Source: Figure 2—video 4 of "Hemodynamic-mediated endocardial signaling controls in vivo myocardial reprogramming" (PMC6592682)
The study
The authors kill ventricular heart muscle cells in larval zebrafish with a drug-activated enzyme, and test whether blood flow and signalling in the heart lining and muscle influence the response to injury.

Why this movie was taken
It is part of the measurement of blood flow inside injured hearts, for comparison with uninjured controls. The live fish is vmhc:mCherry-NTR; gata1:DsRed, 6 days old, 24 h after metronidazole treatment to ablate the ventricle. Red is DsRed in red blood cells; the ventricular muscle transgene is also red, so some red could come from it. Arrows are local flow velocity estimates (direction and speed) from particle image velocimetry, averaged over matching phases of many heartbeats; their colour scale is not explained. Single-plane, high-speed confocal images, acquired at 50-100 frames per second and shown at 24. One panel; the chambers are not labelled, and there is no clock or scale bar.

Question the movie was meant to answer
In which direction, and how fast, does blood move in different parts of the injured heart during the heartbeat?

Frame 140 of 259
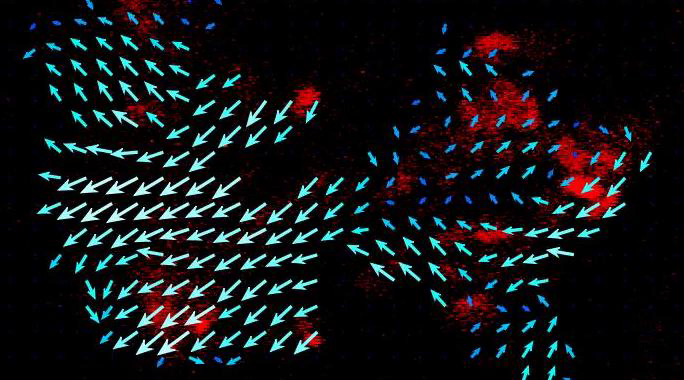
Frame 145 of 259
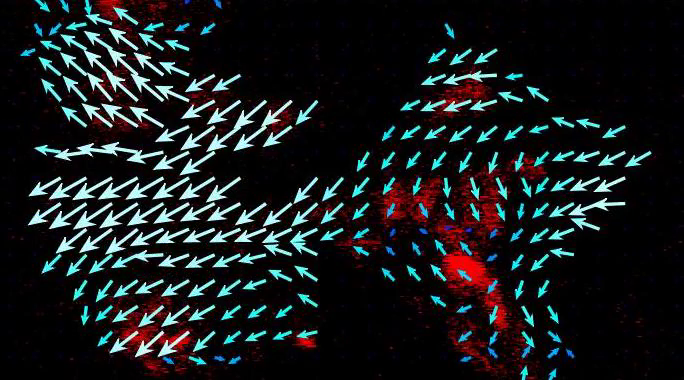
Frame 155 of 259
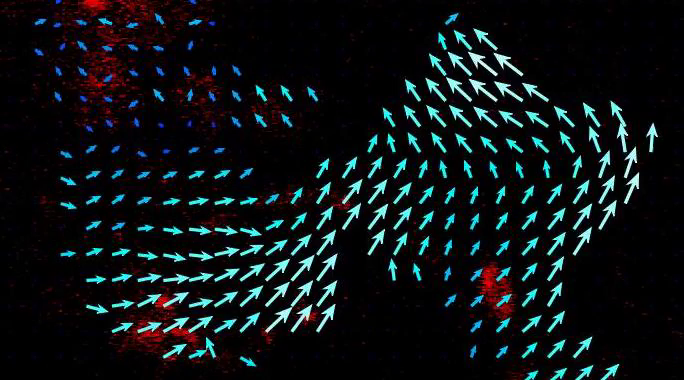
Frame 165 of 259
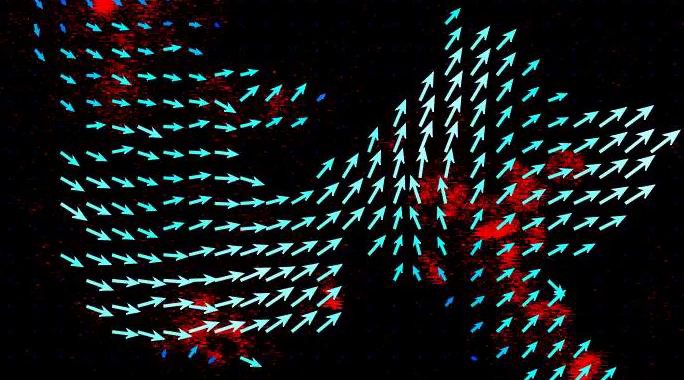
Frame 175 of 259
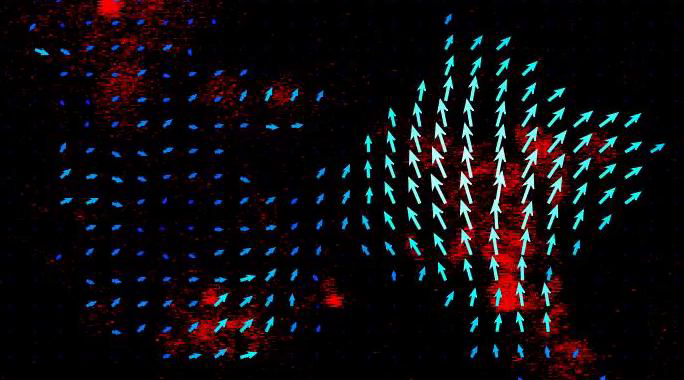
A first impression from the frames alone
Ventricular contraction sends a continuous stream back into the atrium (probable regurgitation). Frames: arrows run unbroken from the lower ventricle through the waist into the atrium when ventricular blood turns toward the canal. The stream dies when the ventricle stops. It recurs at 5-15, 80-88, 155-168 and 230-245. A faint labelled patch appears successively on the ventricular side, in the waist and just inside the atrium (155-165). Earlier notes found no such stream in the control canal. Established: atrioventricular valves normally close in systole, and endocardial cells respond to reversing flow, for example through klf2a. Inference: the injured heart may leak because the valve or the muscle around it no longer closes the canal. Canal endocardium would then feel to-and-fro shear each beat, a possible cue for an injury response. Out-of-plane outflow, wall motion or a different imaging plane could mimic it.

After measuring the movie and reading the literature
Blood flows backward in the injured heart
In one zebrafish heart whose main pumping chamber had been damaged, the measured flow ran backward into the receiving chamber in each of the four heartbeats filmed, which the source paper already reports as its main flow result.

Three things could not be tested: whether the valve leaflets stay open, which chamber drives the flow, and whether other ablated or drug-only hearts behave alike. This is one heart.

What is seen is clear. In 4 of 4 retrograde phases an arrow stream runs from the lower ventricle through the canal into the atrium; the canal component exceeds +9 pixels in 14 of 50 clean images. The movie holds 52 images, about 3.5 beats, with one misplaced image and one badly decoded one. The arrows are phase-averaged, so the beats are not fully independent. In the control, the component along the canal never exceeds +9, although one tighter box and one tilted axis give 1 of 44 and 2 of 47 images above +5. Matching in the raw control movie was inconclusive: 15 of 107 steps pointed toward the atrium, probably mismatches during fast filling.

Is it blood or tissue? Canal arrows exceed mean flanking-wall motion in 12 of 12 stream steps, though scales may differ, and a faint patch shifts faster than the wall in 3 of 4 beats, ambiguously in the other. Against this, wall marks swing with the ventricular arrows, canal arrows correlate 0.67 with wall motion, the wall outpaces the arrows in 2 of 8 forward steps, and the patch starts at nearly the same place each beat. Real canal backflow is most likely, mixed with tissue motion in the ventricle.

'Ventricular contraction sends' goes further than the evidence. The atrial field expands while the ventricular field barely converges, and contraction is reported at about 12% against 41%. The paper's panel labels this field atrial diastole, but its plots place negative canal flow partly in ventricular systole. Atrial re-expansion and weak ventricular contraction both remain possible.

The finding is not new. The nearest paper is the source itself: its text and this movie's caption state retrograde flow, and Fig. 2 plots it. The proposed endocardial cue is its thesis, with klf2a and Notch highest around the canal and reduced when contraction or blood cells are reduced. Retrograde flow with klf2a and notch1b changes is also reported after valve-cell ablation, and in development reversing flow is linked to klf2a. What is left is mechanistic and untested: the driver of the backflow, the valve state and the share of the arrows that is tissue.

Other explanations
1. Wall or valve-plane motion. For: wall marks swing with the arrows (lower-left mark about 55 px per beat; x correlation 0.70-0.79, slope about 1); canal arrows correlate 0.67 with flanking marks, slope 1.27; the patch recurs at one place like an attached structure. Against: arrows exceed wall motion in 12 of 12 stream steps. About 60% that it contributes to ventricular arrows; about 12% that it explains the whole canal stream.
2. Different plane or out-of-plane flow. For: single planes and a differently placed control canal. Against: direction reverses within one plane and beat. About 5% as sole cause.
3. Smoothing, phase-averaging or splice artefact. For: sparse tracers, phase averaging, one misplaced image. Against: four recurrences, three of them free of the misplaced image. About 3%.
4. Drug or transgene effect without ablation. Cannot be tested; the flow control is described as gata1:DsRed control hearts, and I found no drug-only flow control.

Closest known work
PMC6592682 (opened, source): nearest; same movie, same finding, with quantification and the klf2a/Notch consequence. Left over: the driver, valve state and share of wall motion, none of which I established.
PMC6831700 (opened, passages): valve-cell ablation raises retrograde flow fraction, with ectopic klf2a and notch1b; valve rather than muscle is ablated.
PMC2773122 (opened, passages): reversing canal flow linked to klf2a in normal development before valves form.
PMC7251007 (opened, passages): cites the source flow result; klf2a rises at the canal after ventricle ablation.
PMC10817848 (opened, passages): cites the same oscillatory flow.
PMC11346936 (not opened, search opening only): medaka PIV mentioning retrograde flows.

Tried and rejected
Block matching in the raw control canal recovered 14 of 14 synthetic shifts but gave 34 steps toward the ventricle, 15 toward the atrium, out of 107. Many of the 15 cluster once per beat; frames inspected at two of these (near 57-62 and 88-91) show the ventricle filling, so they are probably mismatches of fast flow. This does not independently prove that backflow is absent in controls. Diagonal control projection rejected because it mixes in atrial flow. Leaflet-crossing cell tracking impossible. A check failed and was rerun as a check.

